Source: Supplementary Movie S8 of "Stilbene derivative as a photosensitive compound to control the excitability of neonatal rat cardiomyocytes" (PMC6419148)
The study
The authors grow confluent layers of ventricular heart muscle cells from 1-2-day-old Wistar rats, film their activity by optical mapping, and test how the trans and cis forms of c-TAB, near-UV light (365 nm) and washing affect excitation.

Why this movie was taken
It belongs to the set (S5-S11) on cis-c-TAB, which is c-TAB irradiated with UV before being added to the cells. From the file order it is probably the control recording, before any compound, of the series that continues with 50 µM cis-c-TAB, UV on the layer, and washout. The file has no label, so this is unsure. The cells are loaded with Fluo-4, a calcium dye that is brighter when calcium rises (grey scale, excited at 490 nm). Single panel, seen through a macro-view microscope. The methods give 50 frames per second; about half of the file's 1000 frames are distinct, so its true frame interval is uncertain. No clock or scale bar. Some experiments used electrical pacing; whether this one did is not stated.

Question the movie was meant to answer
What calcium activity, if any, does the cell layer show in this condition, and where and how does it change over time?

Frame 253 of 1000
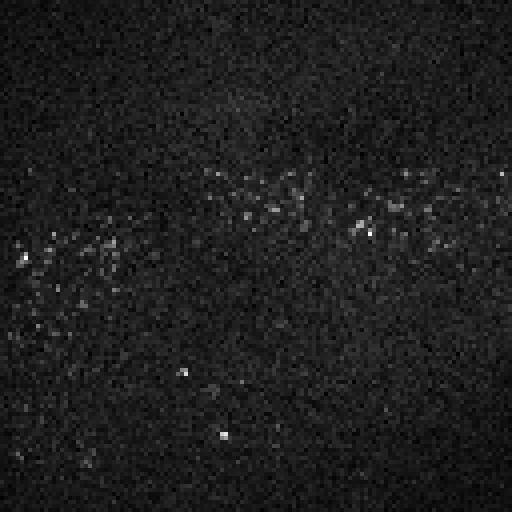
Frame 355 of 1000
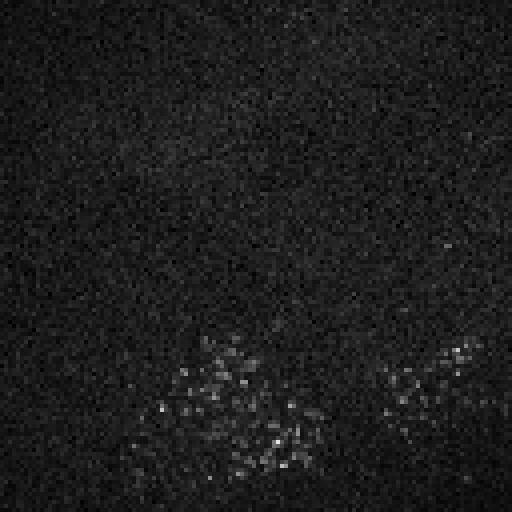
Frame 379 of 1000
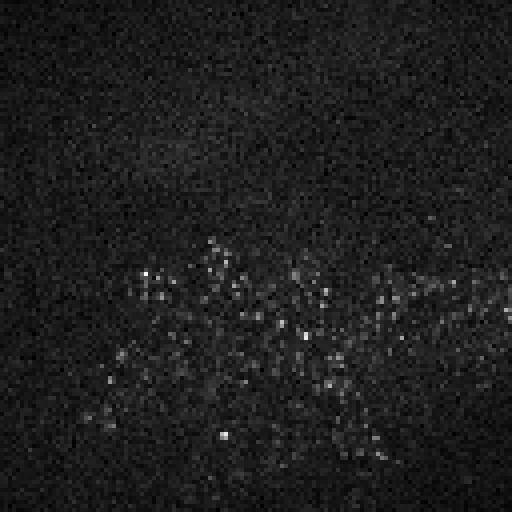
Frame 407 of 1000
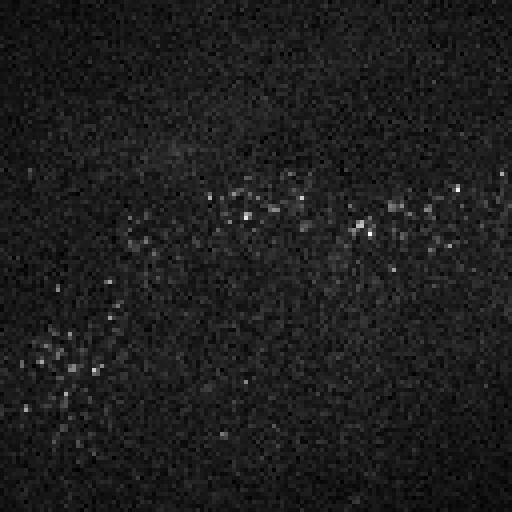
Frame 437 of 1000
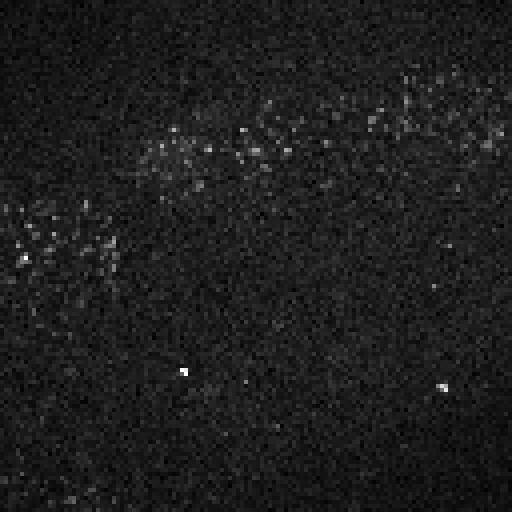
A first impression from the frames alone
Lengthening entry delay, then a dropped beat, at the lower-edge entry. Seen: a central patch grows from lower-edge activity near frames 172, 343, 514 and 685, but none grows by 856. The notes measure edge-to-centre delays of about 28, 36, 40 and 50 frames before the failure. Established: lengthening delay followed by a dropped response is Wenckebach-type conduction, known at weakly coupled junctions. Inference: it arises in a two-dimensional sheet at one narrow entry, and the missed beat leaves the interior free to be invaded by the other route. A supposed reference layer would then be near block already.

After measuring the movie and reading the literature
Heart-cell wave enters later, then misses a beat
In one untreated sheet of rat heart cells, waves entering through a narrow spot near the lower edge took longer to get through over four beats, and the fifth reached the spot but did not cross.

First, what could not be tested. The movie has no change of rate, it ends before normal entry could resume, and nothing in it measures coupling or voltage. The evidence is one sequence: four waves that crossed and one that did not.

The layer is an untreated control (supplement). About every 160 frames a wave runs along the lower border and ignites a patch just above it, from which it sweeps up the sheet. The first reader saw ignition come later each time and then fail. That is correct. Measured from a steady left-edge cell, delay rises on every beat in 28 of 28 cells across the entry, and all 28 are silent on the fifth beat, when 15 of 16 border cells fire. The mean delay is 21, 26, 33, 39, then block. Past the entry it stays near 3 frames.

The far side follows at 164-166 frames while the left-edge input repeats at about 159. Rest before each attempt falls 148, 148, 143, 138 as the local delay goes 15.5, 17.3, 23.0, block. Less rest, slower crossing, then a miss is the established Wenckebach pattern. I put that reading at 0.6. Weak coupling at the entry is inference.

Several measurements narrow it. Beat 1 entered at up to three places, later beats at one, so some lengthening is loss of side entries. At the closest cells beat 2 is no slower than beat 1 (17.2, 15.5). The border strip below the entry slows as well. Input to the right shrank on the missed beat. Steadily rising delays also occur on the left side of the sheet (95 of 413 pairs), though hardly at upper right (2 of 446) or just past the entry (0 of 119). And the competing front had already entered the centre before the miss, so the miss did not open the interior to it; it only let it run further.

Among five other movies, one partly repeats this. S1, another control, drops 2 of 7 beats at an upper border, with a short delay after the first miss and a longer one before the second, but the second miss follows a longer rest, which does not fit. S5 and S7 conduct evenly at slower rates, S9 has no wave, and S11 does not register with this field.

The paper does not describe this; Figure 4 maps one beat. Delay and intermittent block at a narrow entry are known in patterned human atrial-like sheets. What remains is a single natural example in a rat sheet used as a control, already near its conduction limit at one spot.

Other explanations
1. Loss of parallel entries or a shifting front, not slowing through one gate: 0.2 as sole cause, about 0.8 as a contributor. For: about three entries on beat 1 and one afterwards; (124,67) and (121,69) fail on the missed beat; left-side pairs show similar drifts as fronts turn. Against: with one entry, beats 2-4 still lengthen in 28 of 28 cells, then block beside firing drivers.

2. Steady run-down (dye, light, temperature), the miss being the end of a drift: 0.1. For: delays only increase and no reset could be seen. Against: upper-right pairs (2 of 446) and pairs past the gate (0 of 119) do not slow. S1 recovers after a miss, but that is another layer.

3. The edge input weakens or moves away: 0.08. For: edge62-80 halves and 1 of 16 border cells fails. Against: 15 of 16 fire and the two brightest drivers are unchanged.

4. The descending front leaves the patch refractory: below 0.03. The patch fires at 651, before that front reaches y about 70-75 near 685, and the front does not reach the patch before the miss.

5. Artefact (repeats, drift, blinking pixels): below 0.02.

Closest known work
Nearest opened: PMC6610482. Patterned human iPSC atrial-like sheets with a narrow isthmus into a wide area; faster pacing gives conduction delay, intermittent regional block, 2:1 and unidirectional block. Same: sheet, narrow entry, delay and intermittent block. Differs: designed isthmus, controlled pacing, human cells; the returned passages give no beat-by-beat lengthening before a miss. Left as new: one natural example in an unpatterned rat sheet with cell-level timing.

PMC4935945 (opened): simulated 'dynamical Wenckebach block' at a heterogeneity, 1:2 block spreading in space; a model, no progressive lengthening in tissue.

PMC10604593 (opened): review of in vitro arrhythmia models with delays and unidirectional block; no Wenckebach in the returned passages.

PMC6004038 and PMC4452796 (abstracts only): reentry in HL1-6 cells and in neonatal rat monolayers.

PMC6419148 is the source. Classic Wenckebach studies in isolated cells and sucrose-gap tissue are recalled, not opened.

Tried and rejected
Repeated or spliced frames: excluded. Regional timing for beat 1 overstates early lengthening because that beat entered from the sides too, so single cells were used. A claim that lengthening occurs only at the gate was tested and narrowed: the strip below slows too, and 95 of 413 left-side pairs drift. Descending front as the cause of the miss: excluded by timing. Following the same gate in S11: no registration. S1 as a clean repeat: only partial, because its second miss follows a longer rest. Two S5 regions could not be timed for the first wave, already under way at file start. No conversion to seconds because the frame interval is uncertain.

